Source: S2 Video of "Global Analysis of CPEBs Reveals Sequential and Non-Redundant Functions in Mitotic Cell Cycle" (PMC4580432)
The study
CPEBs are RNA-binding proteins that control poly(A) tail length and translation of mRNAs. The authors deplete each of the four (CPEB1 to CPEB4) separately in cultured human HEK-293 cells and examine cell division, translation and polyadenylation.

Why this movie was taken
It belongs to a set of five (control and one knock-down per CPEB) used to follow chromosomes in live cells. Here the cells carry an IPTG-inducible shRNA against CPEB1. IPTG was added, two days later the cells were transiently transfected with fluorescent histone H2B, and imaging began after one more day. H2B marks chromatin; it is shown in greyscale, brighter meaning more signal. The caption calls it H2B-GFP, but the text says a red fluorescent H2B fusion (mKate2 in the methods), so the fluorophore is unsure. Single panel, automated inverted microscope. Images were taken every 10 min; no clock or scale bar is visible in the frames supplied.

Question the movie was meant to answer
How do chromatin and mitosis behave over time in cells depleted of CPEB1?

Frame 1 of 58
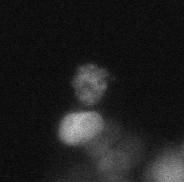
These human HEK-293 cells carry their DNA wrapped on histones, and the transfected H2B fusion joins those nucleosomes, so its signal follows chromatin through the cycle. In a normal division, cyclin B-Cdk1 and condensins compact the chromosomes, the nuclear envelope breaks down, the spindle lines the chromosomes up at metaphase, and the checkpoint holds anaphase until every kinetochore is attached. In other systems, notably frog oocytes, CPEB1 times this kind of progression by controlling poly(A) tails and so the translation of mRNAs such as cyclin B1. After about three days of shRNA induction, the movie asks whether cells with less CPEB1 still enter, complete and leave mitosis.

Two cells are in focus and appear to be in different states. The lower one is in interphase: its chromatin fills a smooth oval nucleus almost evenly, as expected of decondensed DNA inside an intact envelope. Its upper neighbour has mottled chromatin with a ragged edge and a darker interior patch. It may be condensing chromosomes in prophase or early prometaphase, although a lumpy interphase nucleus with a nucleolus is possible; the next frames should decide. Its weaker signal probably reflects uneven plasmid uptake. Nuclei deeper in the clump are too defocused to stage.

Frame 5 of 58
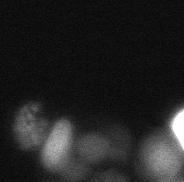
Over these 40 minutes neither in-focus cell divides. The mottled cell keeps clumpy, ragged chromatin with shifting dark gaps, and by the end its chromatin is more spread out, with no metaphase plate or separating sets. Its uneven outline contrasts with its neighbour's smooth one and resembles the unaligned, condensed chromosomes that a control cell of this set shows on entering mitosis. If this is prometaphase, alignment is late: that control cell forms a plate within about 20 minutes, and HeLa controls take about 34 minutes from envelope breakdown to anaphase (PMC3149067). Unattached kinetochores could be keeping the checkpoint on. The lack of further brightening doesn't argue against this, since chromosomes already condensed at the start needn't compact more. A misshapen or stressed nucleus remains possible, and a CPEB1 effect cannot be inferred from this cell alone.

Its neighbour stays in interphase: the nucleus turns and narrows progressively, but its chromatin remains smooth and gains no brightness, which argues against a condensed plate. The two cells swing around together, so cell crawling and pulling within the loosely attached clump probably reorient or squeeze this nucleus. A very strongly H2B-positive cell enters beside the clump, too saturated to stage.

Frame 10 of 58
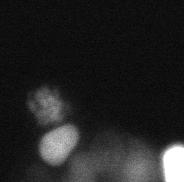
No cell divides over these 50 minutes. The mottled cell is still without a metaphase plate or separating sets about 90 minutes into the movie. Its chromatin ends in a smaller, ragged mass with short projections and dark gaps. Chromosomes that are condensed but not aligned would look like this, so a prolonged prometaphase, with unattached kinetochores keeping the checkpoint on, becomes more plausible. The case is not settled: the cell blurs out of focus midway, so its compaction can't be timed, and a tilted, lobed interphase nucleus or early chromatin collapse in a stressed cell could look similar.

Its neighbour remains in interphase, with smooth chromatin inside a sharp outline. Its nucleus widens back to a broad oval within about 20 minutes and then holds roughly that shape, although blur exaggerates the first step; the earlier narrowing was therefore reversible, from turning or squeezing rather than plate formation. Its brighter signal at the end, when both cells sharpen, probably reflects focus, not condensation. The pair also swings back, so the mottled cell returns toward its starting position relative to its neighbour, probably as they and the clump shift on a weak attachment.

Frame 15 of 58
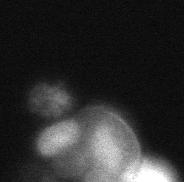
None of the cells divides over these 50 minutes; the main event is mechanical, as the clump closes in on the pair. A large, rounded cell or cell mass sharpens at its edge and reaches the interphase neighbour, whose nucleus narrows again as it arrives. Its chromatin stays smooth, so squeezing or turning still explains the shape better than plate formation.

Inside the large rounded body, an elongated, brighter mass emerges with diffuse signal around it. It is probably a nucleus coming toward focus, with the haze coming from unincorporated H2B fusion or stray light from the saturated cell. A rounded mitotic cell is possible, but the mass is too broad and soft to call a metaphase plate.

The mottled cell's chromatin spreads into a broader, patchy mass, still without a plate at about 140 minutes. The pair is softer in focus at the end than at the start, so the smoother, rounder look doesn't show decondensation or a return to interphase. A prolonged prometaphase is neither strengthened nor weakened, and an irregular nucleus remains possible.

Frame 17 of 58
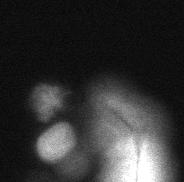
The strongly H2B-positive cell pushes further into the clump over these 20 minutes, and the cells beside it rearrange. A thin dark seam now runs through its glare and on into the dimmer rounded body, probably a border where two cells press together, made visible by out-of-focus light. It shouldn't be read as anaphase or cytokinesis: no plate preceded it, and the signal on either side is diffuse rather than two compact chromatid sets.

The rounded body draws away from the interphase cell, whose nucleus widens again within two frames while its chromatin stays smooth. That fits release from squeezing, although turning could contribute.

The mottled cell's chromatin goes from a broad, patchy mass to a smaller wedge with a fine side projection, as focus sharpens. The projection could be a protruding chromosome arm, which a smooth nuclear envelope would not allow, so prometaphase gains some support. A folded nucleus turning edge-on remains possible; at about 160 minutes there is still no plate or segregation.

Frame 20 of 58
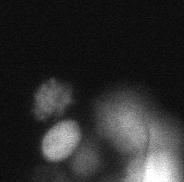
No cell divides over these 30 minutes, but the mottled cell again shows coarse, clumped chromatin. Its wedge becomes a rounder mass within 10 minutes, then shows bright clumps and short strands with a knobbly edge, and ends broader around a darker patch. Condensed chromosomes that keep moving without aligning would look like this, so a long prometaphase held by the spindle checkpoint gains some support. About 190 minutes in there is still no plate, and the signal stays weak, so an irregular interphase nucleus or one in a stressed cell isn't excluded. The quick return from the wedge argues against steady collapse.

The interphase nucleus turns and ends slightly narrower, its chromatin still smooth. A dim nucleus beside it becomes more distinct as the clump loosens.

The strongly H2B-positive cell draws back, and the rounded body's haze settles into one broad, soft mass. The seam's upper part fades while its lower part shifts with the moving cells, supporting a cell contact rather than a cleavage furrow.

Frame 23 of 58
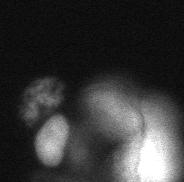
The mottled cell gives its clearest picture yet of unaligned, condensed chromosomes. A dark cleft first sets off a smaller side group. The gaps then shift, and the chromatin ends as thick strands and clumps in an open, curved mass with a lobe beside the interphase neighbour. The cleft doesn't persist as two equal sets, so this isn't anaphase. At about 220 minutes there is still no plate, which strengthens a long prometaphase in which microtubules move chromosomes without attaching them all stably. Better focus may add to the contrast, and a folded or stressed nucleus remains possible.

The interphase nucleus lengthens and narrows while its chromatin stays largely even, so it is probably being squeezed or turned again. The dim nucleus beside it fades, probably as it leaves focus.

The rounded body's chromatin-like mass becomes a long, soft band as the strongly H2B-positive cell moves in. The seam now curves around the band's end, as a border between pressed cells would.

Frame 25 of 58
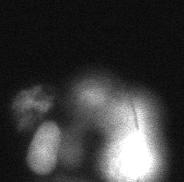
The mottled cell remains unresolved: its chromatin keeps rearranging but makes no plate or lasting pair of equal sets by about 240 minutes. Its side lobe first stands apart across a dark gap, then dims while a bar-like clump runs through the main mass. Condensed chromosomes moved by microtubules without stable alignment could do this, so long prometaphase stays plausible, but a lobed nucleus tilting through focus could too.

The rounded body's soft band resolves into a rounder mass and a separate haze beside the strongly H2B-positive cell, which is pressing in. Anaphase is unlikely: the parts separate along the band's long axis rather than across it, and they are unequal and diffuse. The last note's single mass was therefore probably two overlapping nuclei, or one nucleus plus glare. The seam straightens, as a contact between shifting cells might.

The interphase nucleus lengthens with its chromatin still smooth, and the dim nucleus beside it becomes clearer again, so its fading was reversible, probably a focus change.

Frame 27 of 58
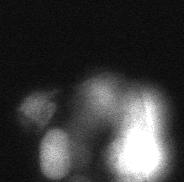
No cell divides over these 20 minutes, and the mottled cell's chromatin draws into a smaller, more even mass. Its side lobe dims to a faint fringe in the first 10 minutes, the coarse strands blur, and a thin projection then extends from the edge. At about 260 minutes there is still no plate or segregation. The projection could be a stray chromosome arm in a long prometaphase. The smoother texture needn't mean a nucleus has re-formed: in a CPEB4-depleted cell of the same set, chromosomes that stay unaligned for hours also pass through compact, fairly even phases. A folded nucleus turning, or loss of focus in this cell, remains possible.

The strongly H2B-positive cell now has a bright streak running from its glare where the dark seam was. The switch takes one frame and then persists, so it may be light bent differently at the same cell contact as the cells tilt; a chromatin lobe of that cell is also possible. Neither reading requires anaphase.

The interphase nucleus turns upright, its chromatin still smooth, while the dim nucleus beside it fades again.

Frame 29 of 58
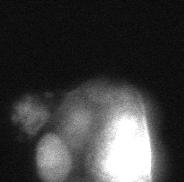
The mottled cell now has a small chromatin-like speck lying apart from its main mass. The thin projection breaks up within 10 minutes, leaving this speck on the same side, and it persists as the cell moves. It could be a chromosome left outside a long prometaphase array, a micronucleus, or a fragment shed by a stressed nucleus. The main mass regains dark gaps, then a ragged, patchy texture, so its earlier smoothness was reversible and probably a matter of focus. At about 280 minutes there is still no plate or segregation.

The strongly H2B-positive cell presses inward, and its bright streak first merges with the glare, then becomes a sharp line along the cell's outer side. That favours light bent at a cell border over a chromatin lobe.

The rounded body's soft mass fades, and another appears closer to the interphase cell, through nuclear movement or a second nucleus entering focus. The interphase nucleus tapers, then broadens, its chromatin still smooth, as expected if neighbours are squeezing or turning it.

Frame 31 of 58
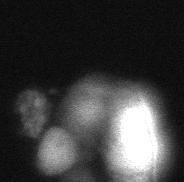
The mottled cell's chromatin takes on a more bounded look without aligning or dividing. It blurs for one frame, then appears as a tapered mass with a fairly continuous outline, bright clumps and darker patches. The neighbour's edge is also softened in these frames, so partial defocus may be hiding free chromosome ends. The darker patches could be nucleoli or gaps between chromosomes. At about 300 minutes there is still no plate or segregation; an irregular interphase nucleus is possible here, but this doesn't outweigh the ragged, strand-like chromatin seen in sharper frames, which fits a long prometaphase better. The speck disappears with the blur and returns on the same side, so it probably only left focus. It could be a stray chromosome or a micronucleus.

The interphase nucleus broadens into a blunt, rounded triangle with smooth chromatin, probably as pressure from its neighbours changes or it turns. The rounded body's soft mass persists and shifts away from it, while a darker gap opens toward the strongly H2B-positive cell, so the clump is loosening there. That cell's sharp outer line softens, again fitting a border effect.

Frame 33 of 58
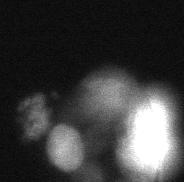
The mottled cell's chromatin loses its bounded look. It blurs into two soft lobes, then sharpens into a ragged, bent mass with a side notch, coarse clumps and a dark patch. Condensed chromosomes in a long prometaphase fit the ragged outline best, now that focus partly recovers; a deeply lobed nucleus turning through focus is the main alternative. At about 320 minutes there is still no plate or segregation. The speck fades with the blur and returns on the same side, so it is probably a lasting body, such as a micronucleus or stray chromosome.

The interphase nucleus rounds from a blunt triangle into a smooth, sharply bounded oval, which fits easing pressure as the clump loosens, although turning could contribute. The rounded body's haze gathers into one broad, round mass and moves away from this cell, as a single defocused nucleus would. The strongly H2B-positive cell also draws back, and its outer line is gone, again favouring a border effect.

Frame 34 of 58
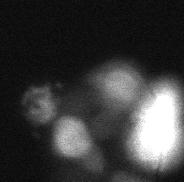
The mottled cell still hasn't divided at about 330 minutes; its chromatin goes from a bent, notched mass to a rounder one, with patchy clumps around a darker centre. In prometaphase, chromosomes can form a ring around the spindle, which would look like this end-on, but so would an interphase nucleus with a nucleolus. The change within one frame suits a lobed nucleus turning as well as chromosome movement, so neither gains clearly. The speck keeps its place beside the main mass, supporting a lasting body carried with the cell. A fainter spot on the opposite side is too weak to count as a second one yet.

The interphase nucleus changes from an oval to a blunt, slightly angular shape, its chromatin still smooth. A dim nucleus now abuts or overlaps its lower flank, so renewed pressure or turning could explain this. All the cells shift the same way, suggesting the whole clump moved or the stage drifted. The rounded body's mass becomes more compact, probably through focus or rotation, without forming a plate.

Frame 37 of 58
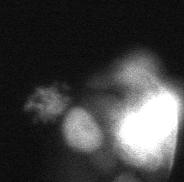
The mottled cell's chromatin loosens over these 30 minutes, and about 360 minutes in it still has no plate or segregation. It first rounds into a knobbly mass around small dark gaps, then opens into strands with ragged projections on the side away from its neighbours. Such free ends suit condensed, unaligned chromosomes better than a smooth-enveloped nucleus, so long prometaphase gains some support; a stressed, misshapen nucleus remains possible. The speck stays beside the mass, and the faint spot opposite, too weak to count last time, persists in the next two frames, so more than one chromosome or micronucleus may lie outside the main mass.

The interphase nucleus briefly shows a shallow indentation, then becomes a smooth egg shape, probably deformed or turned as the strongly H2B-positive cell pushes toward it. That cell's seam reappears, then gives way to a sharp outer edge, again favouring a cell border over division. The rounded body's mass shifts away and dims without condensing.

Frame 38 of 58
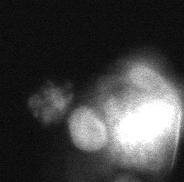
The mottled cell still hasn't divided at about 370 minutes: its chromatin exchanges its free, strand-like ends for blunt lobes around dark gaps, with one lobe partly set apart on the side away from its neighbours. The mass stays as irregular in outline as 10 minutes earlier, so this is a rearrangement rather than the return of a smooth nucleus. Unaligned chromosomes shifting around a spindle fit best; a lobed or fragmenting nucleus remains possible. The speck persists near the mass, but the faint spot opposite can't be picked out, so a second outlying body is not supported here.

The strongly H2B-positive cell turns or flattens, its saturated core becoming a tilted oval, and its glare spreads to the interphase neighbour. That nucleus becomes rounder, with a faint darker centre, perhaps a nucleolus, and no sign of condensation. The rounded body's mass sharpens into an oval, reversing its earlier dimming, which fits an interphase nucleus returning toward focus. The sharp outer line stays, again suiting a cell border.

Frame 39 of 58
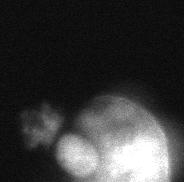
The mottled cell still hasn't divided at about 380 minutes. Its chromatin opens into a horseshoe around a dark gap, with blunt, uneven projections and a notch on the far side of the mass. Unaligned chromosomes around a spindle fit this well: the control cell of this set passes through a similar open, ragged horseshoe in its first mitotic frame, then makes a plate. A deeply lobed nucleus could also form this shape, though not so readily its uneven projections. The speck can't be separated from the main mass here, probably through overlap or focus.

All the cells shift the same way, so the clump, or the stage, has moved. The deeper cells shift somewhat further, which suggests that the clump also turns. The interphase nucleus lengthens into a tilted oval with smooth chromatin, as turning or squeezing would produce.

The rounded body now shows a smooth, domed edge that continues along the strongly H2B-positive cell, where the sharp line was. This supports a cell or clump border lit by that cell's glare. Its oval mass dims again into soft patches, without condensing or segregating.

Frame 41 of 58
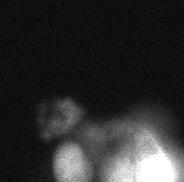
The clump loosens over these 20 minutes, and no cell divides. The rounded body's domed edge disappears within 10 minutes as the strongly H2B-positive cell draws away, leaving a darker gap beside the interphase nucleus. That cell's saturated core becomes more compact next to a broad, dimmer mass, probably a second nucleus or its glare. The two parts are unequal and diffuse, and no plate came first, so this isn't anaphase. One soft patch in the rounded body briefly sharpens, then blurs again, as a nucleus passing through focus would.

The mottled cell's horseshoe loses its notch and becomes a lopsided ring, thick toward its neighbours and faint on the far side. A dark centre alone can't stage it, because a control interphase nucleus can show a nucleolus just as dark. But that nucleus keeps a smooth, even rim, whereas this rim is broken and uneven, which fits unaligned chromosomes ringed around a spindle better. It still hasn't segregated at about 400 minutes. A small knob at its edge may be the speck.

The interphase nucleus narrows upright, its chromatin still smooth, and a dim nucleus emerges along its flank. Turning is likelier than squeezing, since its neighbours are retreating.

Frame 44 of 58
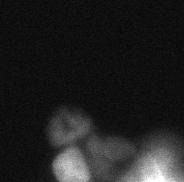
The clump loosens further over these 30 minutes, and no cell divides. The strongly H2B-positive cell draws away, its glare weakens and its sharp edge fades. Beside it, the rounded body's haze first forms an arc around a dark gap, then resolves into a smooth, dim oval nucleus with a smaller patch next to the interphase cell. This supports overlapping interphase nuclei in the deeper clump rather than a rounded mitotic cell, since the oval is even and shows no condensation.

The mottled cell's ring first breaks into coarse clumps and short strands, blurs into one smooth mass, then returns as a rounder, softer ring with a small dark centre. The clumps in the sharpest of these frames suit unaligned chromosomes, which can look like a soft ring when seen along the spindle axis; a nucleus with a nucleolus would give the last frame alone. At about 430 minutes there is still no segregation and no plate seen side-on, though one facing the viewer could be missed. The speck can't be identified.

The mottled cell moves closer to its interphase neighbour, whose nucleus broadens, then becomes tilted and blunt-sided with largely even chromatin, probably through renewed contact or turning.

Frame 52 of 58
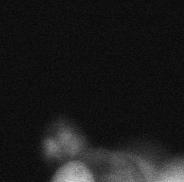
The mottled cell's chromatin draws into a smaller mass of two unequal, soft lobes, and at about 510 minutes it still shows no plate or chromosome segregation. Its ring first persists, then opens into clumps with ragged projections on the side away from its neighbours. After a blurred frame, it reappears as an angular mass with a straight edge facing the clump and a small knob opposite, perhaps the earlier speck. A cleft then divides the lobes. They remain joined and no plate came first, so anaphase is unlikely. The loss of the dark centre and the ragged projections argue against a round nucleus with a nucleolus. A very long prometaphase fits: unaligned chromosomes in a CPEB4-depleted cell of this set also take clefted, lobed shapes without dividing. A lobed or stressed nucleus turning through focus remains possible.

The clump shifts partly out of view. The interphase nucleus tapers briefly, then rounds, its chromatin still smooth. The neighbouring dim nucleus dissolves into a smooth-edged haze crossed by a streak and dark seam, probably overlapping cells and their borders lit by the strongly H2B-positive cell.

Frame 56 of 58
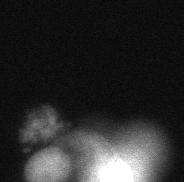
The mottled cell still hasn't divided at about 550 minutes. The cleft between its two lobes disappears within 10 minutes and the chromatin merges into one soft, rounder mass, which further argues against anaphase. As focus sharpens at the end, coarse clumps and short strands reappear around small dark gaps, with a small body on either side: one toward the interphase neighbour, the other toward the clump. Chromosomes scattered outside a very long prometaphase array would look like this, but so would micronuclei beside a misshapen nucleus, or fragments from a stressed one. The recurring clumps show that the intervening smoothness was largely blur, and there has been no lasting decondensation or collapse.

The interphase nucleus comes back into view as a smooth, broad oval, still without condensation. The strongly H2B-positive cell also moves back in, and its glare probably accounts for most of the brightening beside it. The earlier streak and seam vanish, and two broad, unequal hazes flank its core, more like overlapping cells than segregating chromatin.

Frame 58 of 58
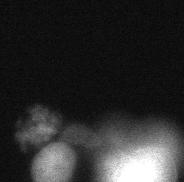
The mottled cell ends the movie undivided, with its chromatin still clumped and unaligned at about 570 minutes. Over these 20 minutes its chromatin first rounds up, then opens into uneven clumps and strands around dark gaps. A short bright bar crosses the mass, but much of the chromatin lies outside it, so it isn't a complete metaphase plate. The body near the interphase neighbour fades, then a projection joined to the main mass appears there; the one toward the clump is lost. Neither is therefore confirmed as a separate micronucleus or chromosome. A very long checkpoint-held prometaphase fits best, since a control cell of this set goes from unaligned chromosomes to anaphase in about 50 minutes. A misshapen or stressed nucleus isn't excluded, and one cell per movie can't show that CPEB1 loss is the cause.

The interphase nucleus tapers, then becomes an upright oval with largely even chromatin; it never visibly entered mitosis. The strongly H2B-positive cell retreats, and a dim, oval nucleus becomes distinct beside the pair, supporting overlapping cells and glare over segregating chromatin.

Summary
H2B reports how chromatin is packed. It normally condenses, aligns at metaphase and separates once the checkpoint is satisfied. CPEBs could affect this by controlling the translation of cell-cycle mRNAs. Over about 570 minutes, no followed cell visibly makes a plate, segregates chromatin or divides. The mottled cell starts with ragged, patchy chromatin (0 min) and keeps rearranging it: coarse clumps (190 min), a more bounded, tapered mass in softer focus (300 min), an open horseshoe (380 min), a ring (400–430 min), two joined lobes (510 min) and uneven clumps again (570 min). Blur explains several smoother phases, but lasting decondensation or collapse never appears. Its uneven outline matches unaligned chromosomes in the control movie, not interphase nuclei, so a very long prometaphase is the best reading; a stalled prophase or a misshapen, stressed nucleus remains possible. Its neighbour stays in interphase, its smooth nucleus repeatedly changing shape and recovering as cells press on it or it turns. The strongly H2B-positive cell pushes in and withdraws repeatedly, and its glare hides deeper nuclei.

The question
The movie answers this partly. In these CPEB1-shRNA cells, one cell keeps irregular, clumped chromatin for about 9.5 hours without a side-on plate or anaphase (frames 1, 20, 39 and 58). In the control movie, a cell goes from unaligned chromosomes to anaphase in about 50 minutes, if filmed at the same 10-minute interval, and its daughters re-form smooth nuclei. HeLa controls take about 34 minutes from envelope breakdown to anaphase (PMC3149067). The mottled cell is therefore probably held before stable alignment. Its entry isn't filmed, so it may have aligned earlier and then lost its plate, and a plate facing the viewer could be missed. Without an envelope marker, prophase can't be told firmly from prometaphase. The neighbour's smooth chromatin shows no mitotic entry, but many interphase cells wouldn't divide in this window. With one informative cell, no rescue and no proof of depletion here, the delay can't be attributed to CPEB1 loss. The CPEB4-depletion movie also contains a long-unaligned cell, so this appearance isn't unique to CPEB1.

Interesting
1. The mottled chromatin keeps changing without progressing or collapsing. This could reflect microtubules moving unattached chromosomes, chromatids scattered after a long metaphase arrest wears down cohesion, as in HeLa cells (PMC3149067), or a lobed nucleus turning. Confidence that it is mitotic is moderate; the cause is unknown. Lamin and tubulin markers, phospho-H3 staining, chromosome spreads and an Mps1 inhibitor would help: checkpoint-held prometaphase should exit, whereas prophase or interphase should not.

2. A small chromatin-like speck accompanies this cell from about 270 to 370 minutes, fading and returning with focus. It could be a stray chromosome, a micronucleus or an apoptotic fragment. I'm fairly sure it is real, but not what it is. Lamin and centromere labelling, a caspase reporter and z-stacks would separate these, and counts against control would test a link to CPEB1.

3. The neighbour's nucleus narrows and recovers repeatedly, often as cells approach or retreat. This suggests elastic squeezing, though turning could look the same. Confidence is moderate, and control daughter nuclei also lengthen and recover, so it needn't involve CPEB1. Three-dimensional imaging of isolated and clumped cells, with and without myosin inhibition, would test it.

